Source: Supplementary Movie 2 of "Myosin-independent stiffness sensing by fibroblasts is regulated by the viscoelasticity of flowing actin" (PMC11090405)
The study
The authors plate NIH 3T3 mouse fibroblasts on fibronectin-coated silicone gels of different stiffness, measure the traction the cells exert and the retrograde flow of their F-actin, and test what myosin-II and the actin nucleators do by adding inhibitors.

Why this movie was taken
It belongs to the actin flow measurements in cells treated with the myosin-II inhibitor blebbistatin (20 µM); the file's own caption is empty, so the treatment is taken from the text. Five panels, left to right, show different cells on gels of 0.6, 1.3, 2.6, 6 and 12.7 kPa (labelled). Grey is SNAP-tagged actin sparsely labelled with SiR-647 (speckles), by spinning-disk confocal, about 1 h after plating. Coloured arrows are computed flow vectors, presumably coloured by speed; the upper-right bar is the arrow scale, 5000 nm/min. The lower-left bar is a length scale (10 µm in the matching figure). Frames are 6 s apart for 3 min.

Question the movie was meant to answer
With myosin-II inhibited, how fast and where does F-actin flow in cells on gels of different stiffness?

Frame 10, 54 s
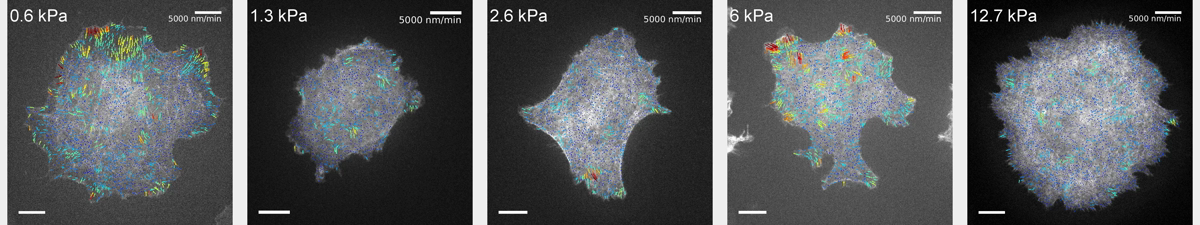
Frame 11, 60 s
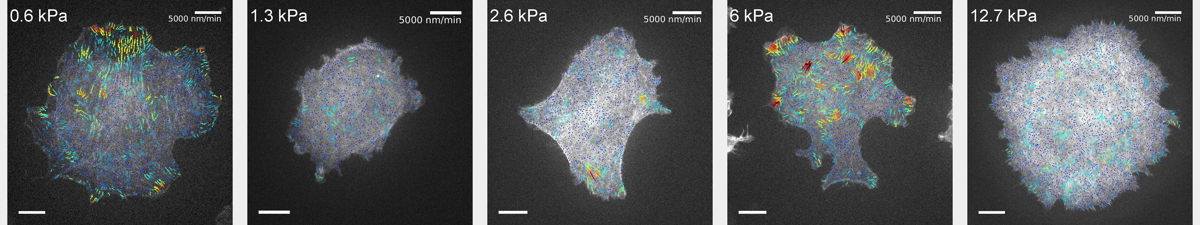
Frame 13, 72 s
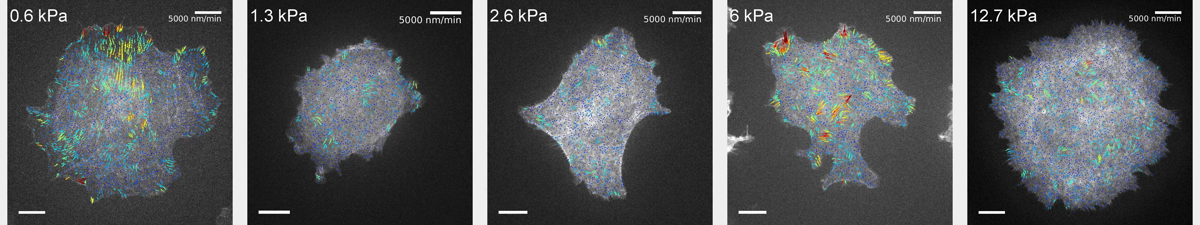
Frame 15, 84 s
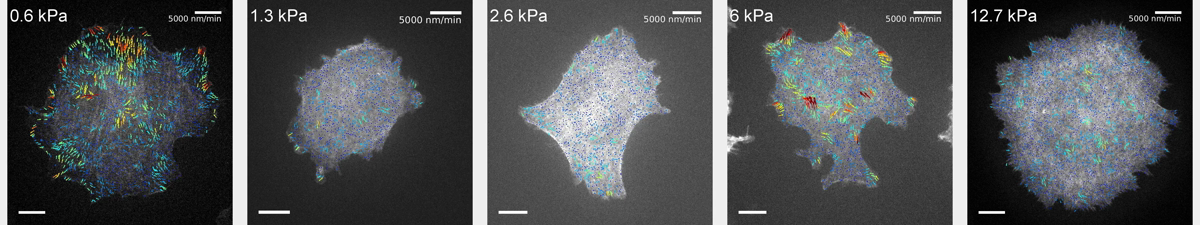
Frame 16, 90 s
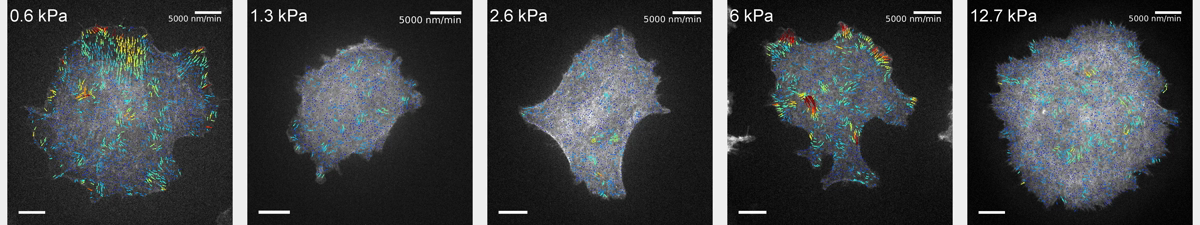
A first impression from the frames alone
Fast inward flow outlasts edge assembly: the network seems to pull away from the edge. Seen: from about 42-54 s the outermost actin thins and the bright rim is lost. The edge draws in by only about 2.7 µm in total, while the depleted zone widens to about 9 µm. Fast, parallel vectors persist behind it and reach about 26 µm at 108 s and again at 138-168 s. Inference: if new filaments no longer refill the edge, polymerisation there cannot be the main push on this network late in the movie. Elastic recoil, residual myosin-II, contraction driven by disassembly or crosslinkers, or release from adhesions could move it instead. The flow values from this cell may then mix a polymerisation-driven phase with a later detached phase, which matters when blebbistatin flow is read as the polymerisation share. Focus drift could cause part of the dimming, but it would not by itself make the inner border of the thin zone move inward.

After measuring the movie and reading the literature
Edge actin fades while inner actin keeps flowing
In one myosin-inhibited fibroblast on very soft gel, the bright actin rim fades around the whole cell over three minutes while, in one broad sector, actin behind the rim still slides inward; whether new actin is still being added at that edge cannot be settled from this movie.

The test this claim most needs did not confirm it. If the network pulls away from a non-growing edge, inward actin speed minus edge retraction should be about zero late in the movie. Measured in four column bands, all four late ranges include zero but are wide, and two early ranges are positive. Loss of assembly is possible, not shown. Everything below concerns one sector of one cell; none of the four other blebbistatin cells clearly repeats it.

What is seen is real but simpler than the first reader wrote. After correcting display offset and bleaching, the bright rim falls from about 0.6 of interior intensity to 0.1-0.2. It starts at the first frame and affects all eight sectors. In the top sector the density profile shifts inward by about 1.5 µm in 150 s, and with arrows masked the actin texture moves inward at about 0.8-1.1 µm/min in the pooled thin zone, and at 0.4 rising to 0.9 some 20 µm inside, against nearly zero in the cell centre. Late thin-zone motion is clear in only two of four separate bands. The fast columns' edge retracts at 0.5-1.1 µm/min overall, with late values depending on threshold. No gap opens; the thin zone was thin from the start. Flow does not simply outlast the rim: most other sectors' edge flow fades with it, and the deep flow dips at about 48-70 s before recovering. The final three vector fields are identical. Bleaching is ordinary and core contrast steady, so general defocus is unlikely, but a lifted edge is not excluded.

The best reading is waning edge assembly with partial retraction of the sheet (about 40%), closely followed by weaker polymerisation still doing the work. What pulls is untested. The paper's inhibitor data favour polymerisation: with latrunculin or SMIFH2 added, average flow nearly vanishes.

The paper already contains part of this. Fig. 7 plots blebbistatin flow over time, including a 0.6 kPa window that falls and recovers, and its text attributes fluctuation to compression and release of the actin network as adhesions let go. Supplementary Fig. 4 shows flow correlating with retraction as well as protrusion. Rim fading with deep flow in one cell was not found there. Flow after reduced assembly is known with myosin active, while other work shows fast flow slowing at once. What remains is a small caution: windows from retracting edges may enter the averages.

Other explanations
(a) Weaker but continuing polymerisation drives all of it: about 35%. For: early net assembly positive in 2 of 4 bands, none shown negative; other sectors' edge flow fades with the rim; the inhibitor data in Fig. 3. Against: the profile shifts inward without refilling, and late net-assembly medians are near or below zero in 3 of 4 bands.
(b) Local lifting, tilt or ruffling of the edge: about 20%. For: dimming is cell-wide. Against: core contrast is stable, though this does not test the edge; no z-stack.
(c) Bleaching or display scaling: about 5%. Normalised and offset-corrected rims still fall. Light exposure as a cause of waning is untested.
(d) Tracking noise: unlikely for the pooled thin zone and y72-86, given the near-zero control. Not excluded for columns 93-108 late or for acceleration at y58-72.
(e) Detachment with an opening gap: not seen.

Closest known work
Nearest: the source paper PMC11090405 (opened): myosin-independent flow that fluctuates by elastic compression and release. Same: drug, cell type, slow rise and fall of flow. Left over: cell-wide rim fading together with deep flow recovering in one sector.
PMC5299216 (opened): polymerisation drives most retrograde bead movement in Swiss 3T3; it recounts Henson et al. 1999 (not opened), where cytochalasin leaves slowed flow plus an actin-free fringe, with myosin active. Differs: acute drug and a true gap.
PMC2535565 (opened): cytochalasin instantly slows fast lamellipodial flow (2.6 to 0.4 µm/min in B16), and lamellipodia retract temporarily. Differs: myosin active; it argues against fast flow outlasting assembly.
PMC3281045 (opened): jasplakinolide thins edge actin in growth cones, little so under blebbistatin. Also points against myosin-free withdrawal.
PMC3914813 (abstract only): transient lamellipodia.

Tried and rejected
My first reading, that late edge assembly is near zero because retraction matches flow, was tested in a check and is not supported strongly enough to keep. First masked correlation returned NaN (bug); rerun in 27, 33. Mask-based edge positions failed once the rim was faint. Arrow-orientation coherence was uninformative. Vector speed was used only as a relative index: arrow lengths suggest about 2-3 µm/min on the bar, raw texture about 1. The WT positive control for raw correlation was poor: a static peak at short lags, partial shift at longer ones, so raw speeds probably underestimate and nulls mean little. Speckle births could not be counted at this resolution. Searches 24-26, 29-31, 35, 38, 39 found no direct precedent under blebbistatin in the titles and openings returned.

